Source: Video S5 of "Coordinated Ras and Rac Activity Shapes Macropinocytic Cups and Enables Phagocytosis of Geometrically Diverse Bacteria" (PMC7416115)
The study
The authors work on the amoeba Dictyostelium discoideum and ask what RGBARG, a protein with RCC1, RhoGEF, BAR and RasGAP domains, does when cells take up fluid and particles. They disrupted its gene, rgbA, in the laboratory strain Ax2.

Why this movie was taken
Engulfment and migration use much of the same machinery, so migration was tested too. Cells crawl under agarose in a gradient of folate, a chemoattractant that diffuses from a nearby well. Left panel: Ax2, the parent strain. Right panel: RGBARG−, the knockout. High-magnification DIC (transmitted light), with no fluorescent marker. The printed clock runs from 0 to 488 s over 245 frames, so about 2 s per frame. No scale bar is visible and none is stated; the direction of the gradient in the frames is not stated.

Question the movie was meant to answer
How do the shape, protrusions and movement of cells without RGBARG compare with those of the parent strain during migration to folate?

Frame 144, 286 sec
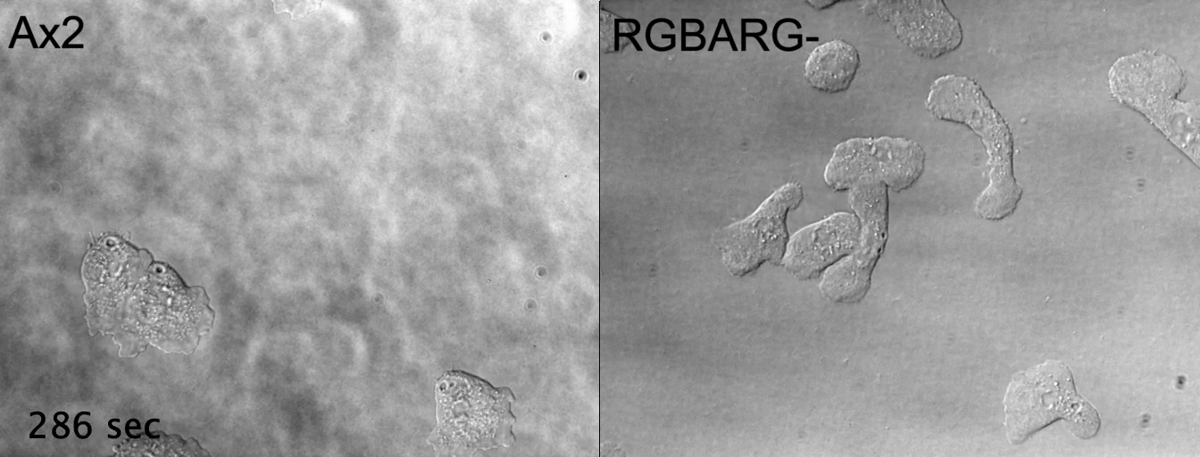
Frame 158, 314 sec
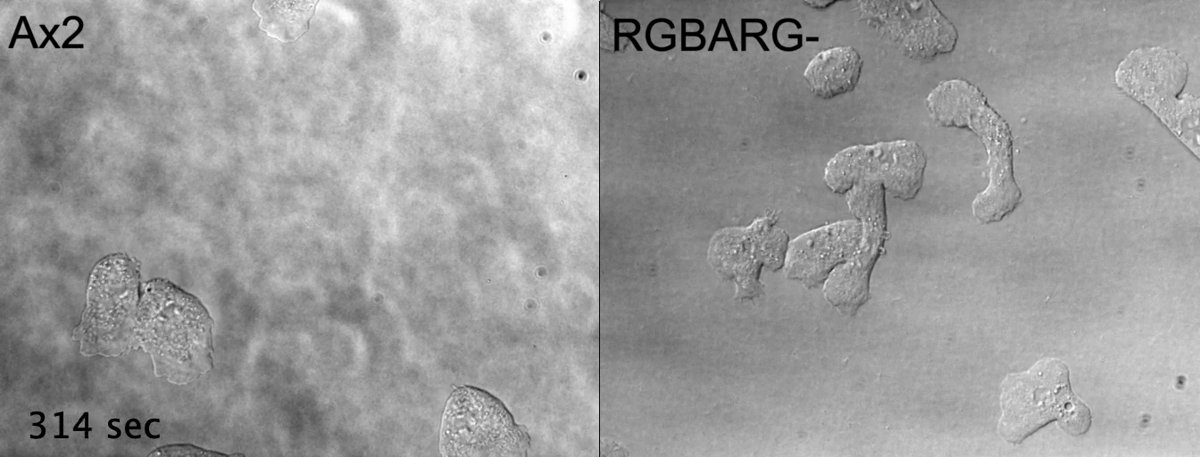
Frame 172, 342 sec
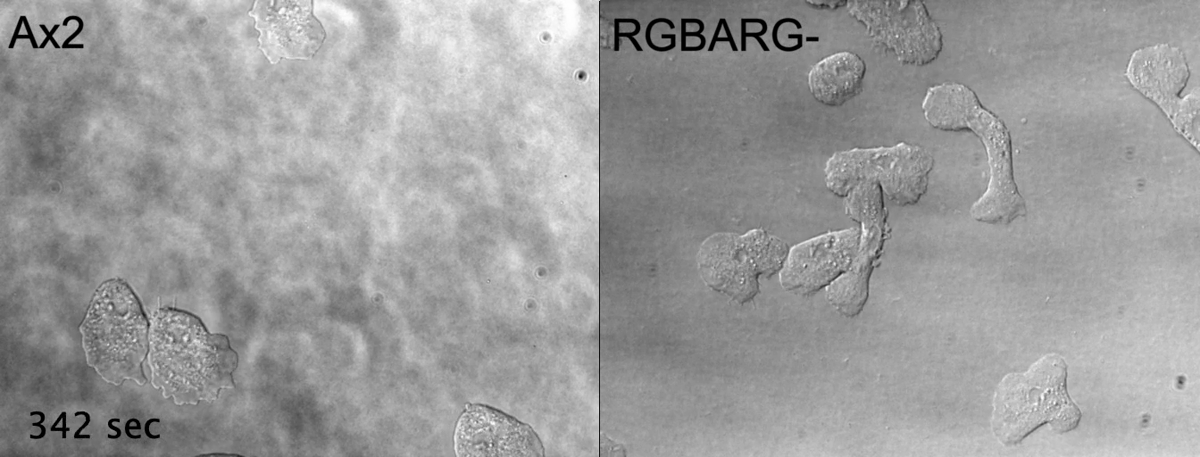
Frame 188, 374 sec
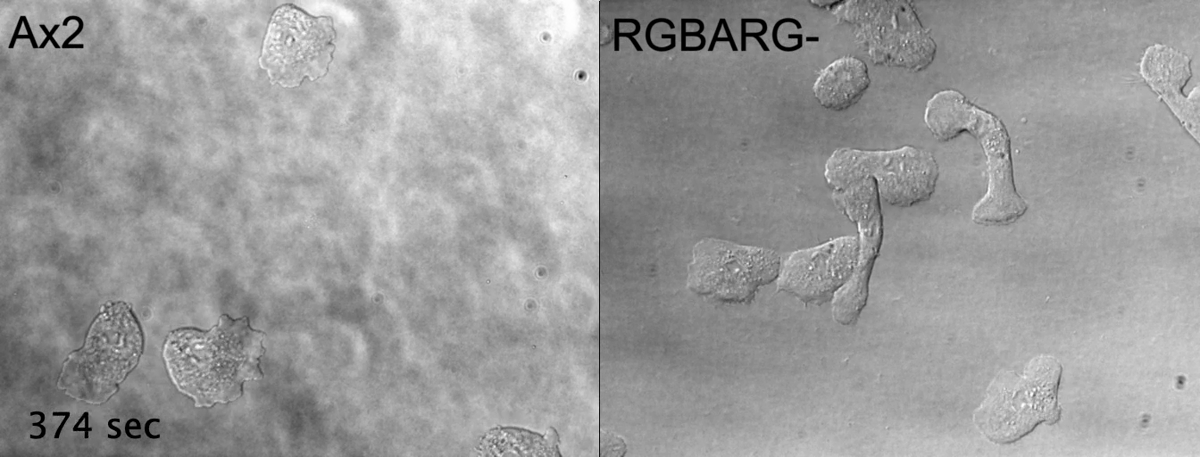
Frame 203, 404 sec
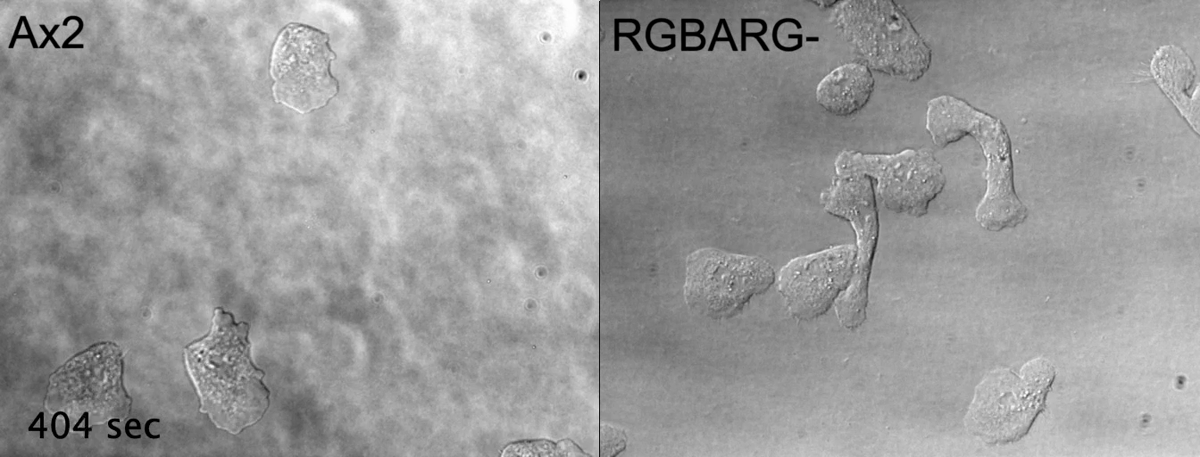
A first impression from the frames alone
Two knockout cells become two bulbs joined by a long thin neck, like stalled tearing in two. Seen: by the second half of the movie the club has a rounded head and a flared foot joined by a narrow middle. The stem cell goes from a plain lens at 0 s to a rounded head and small foot on a long thin neck by 488 s. Neither neck breaks and neither is reabsorbed. Established: Dictyostelium cells, especially multinucleate ones, can divide by traction when two ends crawl apart. Inference: both ends may hold active fronts, so this could be attempted cytofission rather than slow migration. It could also mean that some knockouts carry more than one nucleus; visible cell size varies (one small round cell, one very large edge cell). The neck in the uncrowded club cannot be explained by neighbours alone.

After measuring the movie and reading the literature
Two mutant amoebae stretch into dumbbells without splitting
Two mutant amoebae crawling under jelly were dumbbell-shaped and neither split during the eight-minute movie; five similar mutant dumbbells that could be followed to an outcome pulled back into one body, so a slowly resolved contest between two ends is more likely than a cell tearing itself in two, though the fate of these two was not seen.

What cannot be tested comes first: no nuclei, myosin or front marker were imaged in this assay, and the movie ends before either cell's fate is seen. What follows about cause is inference.

Two knockout cells are dumbbells, and neither split nor recovered in 488 s (0 of 2). The first reader asked whether they are stalled in tearing apart. The club does not behave that way: it is necked from the first frame, its neck stays 24-30 px, and after lengthening from 137 to about 170 px it ends at 159 px with both ends travelling down the image. Both ends do protrude, so two active ends have some support.

The stem cell is less clear. Its waist forms where a neighbour leans on it. By hand outline the foot shrinks from about 1500 to 650 px while the head grows, and the foot tip retreats slightly, as expected of a losing end. The middle of the neck holds at 11-14 px, but beside the foot it falls from 20 to 8 px between frames 195 and 245. A coming pinch-off is not excluded.

Cells with a seen outcome favour recovery. An isolated knockout cell in the same panel absorbed its bulb by about frame 190-200. In Video S4 I followed 11 candidate knockout dumbbells: 4 spread single cells recovered, 2 were apparent divisions after a compact stage, and 5 were touching or U-shaped cells. That makes 5 of 5 spread dumbbells recovering, but they were chosen by eye. Against this, the club has stayed necked at least as long as the recoveries I followed, and its foot does not drain.

The form is not exclusive to the mutant: one Ax2 cell recovered and one separated through a thread. I could not establish any strain difference; the automatic score failed validation and gave equal rates. Size gives no sign of extra nuclei, and does not exclude them.

The paper reports broad, persistent fronts, and splitting PIP3 patches outside migration; I found no dumbbells in its text passages, supplement or Figure S1. The nearest paper opened describes tearing of multi-front Dictyostelium. I hold slow resolution of two ends at about 65% and attempted fission at about 20%. Following the same cells for 30 more minutes, with nuclei and a front marker, would decide.

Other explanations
1. Attempted traction-mediated cytofission (about 20% for either cell). For: both club ends protrude; the stem narrows by its foot (20 -> 8 px at row 290); an Ax2 cell in S4 became two bodies on a thread (frames 90-111) and separated. Against: no thinning in the club; stem mid-neck plateaus; 5 of 5 spread knockout dumbbells with a seen outcome recovered. The needed test (following these cells longer, with nuclei and myosin II) cannot be run.
2. Ordinary late cytokinesis (about 3%). The 2 apparent knockout divisions in S4 were compact, then symmetric, and done in about 1-2 min; the named cells are spread, asymmetric and last minutes. Whether the Ax2 thread event was cytokinesis or fission cannot be told.
3. Neighbour squeezing alone (about 12%, stem only). For: the waist forms at the contact. Against: the neck stays after the neighbour moves down past it (frames 225-245). The club and bottom-right cell were necked in the open.
4. More than one nucleus: untested. The stem is of ordinary size and the club about 1.3 times its neighbours, which neither shows nor excludes it.
5. Image artefact: excluded by a check.

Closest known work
Nearest opened: PMC2645504 (passages), a model paper that reviews cell-cycle-independent cytokinesis C, where large multinucleate Dictyostelium with several leading edges tear apart, and simulates domains joined by narrow channels. Same: two ends and a narrow channel. Different: separation, not recovery, and other mutants.
PMC9563996 (passages): amoeboid/fan switching with raised Ras activity; cites wave-driven cytofission of oversized cells.
PMC8727941 (passages): gmfA-null cells with broad fronts, a cytokinesis defect and multinucleation; precedent for the multinucleate idea in another gene.
PMC12824319 (passages): giant multinucleate cells; no fission result in passages read.
Not opened: PMC10150694 (abstract), neutrophils resolving competing fronts by committing late to one; PMC7104017 (unavailable).
Left as new: only that a few rgbA-null cells under agarose are dumbbells for minutes and that the ones with a seen outcome recover.

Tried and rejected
An automatic neck score in S4 (10,155 Ax2 and 5,132 knockout isolated cell-frames) failed validation: it was 1.0 at frames 62-63 of a visible dumbbell and caught many touching pairs in both strains. It cannot compare strains; its equal rates are reported but prove nothing. Automatic masks of the stem merged with neighbours, so single hand outlines were used, with no repeat-outline error. Neck edges near the foot are noisy. The first script failed on an import. My first draft said the necks do not progress toward a break and gave 75%; the row-290 narrowing and the club's duration speak against that, so both were reduced.

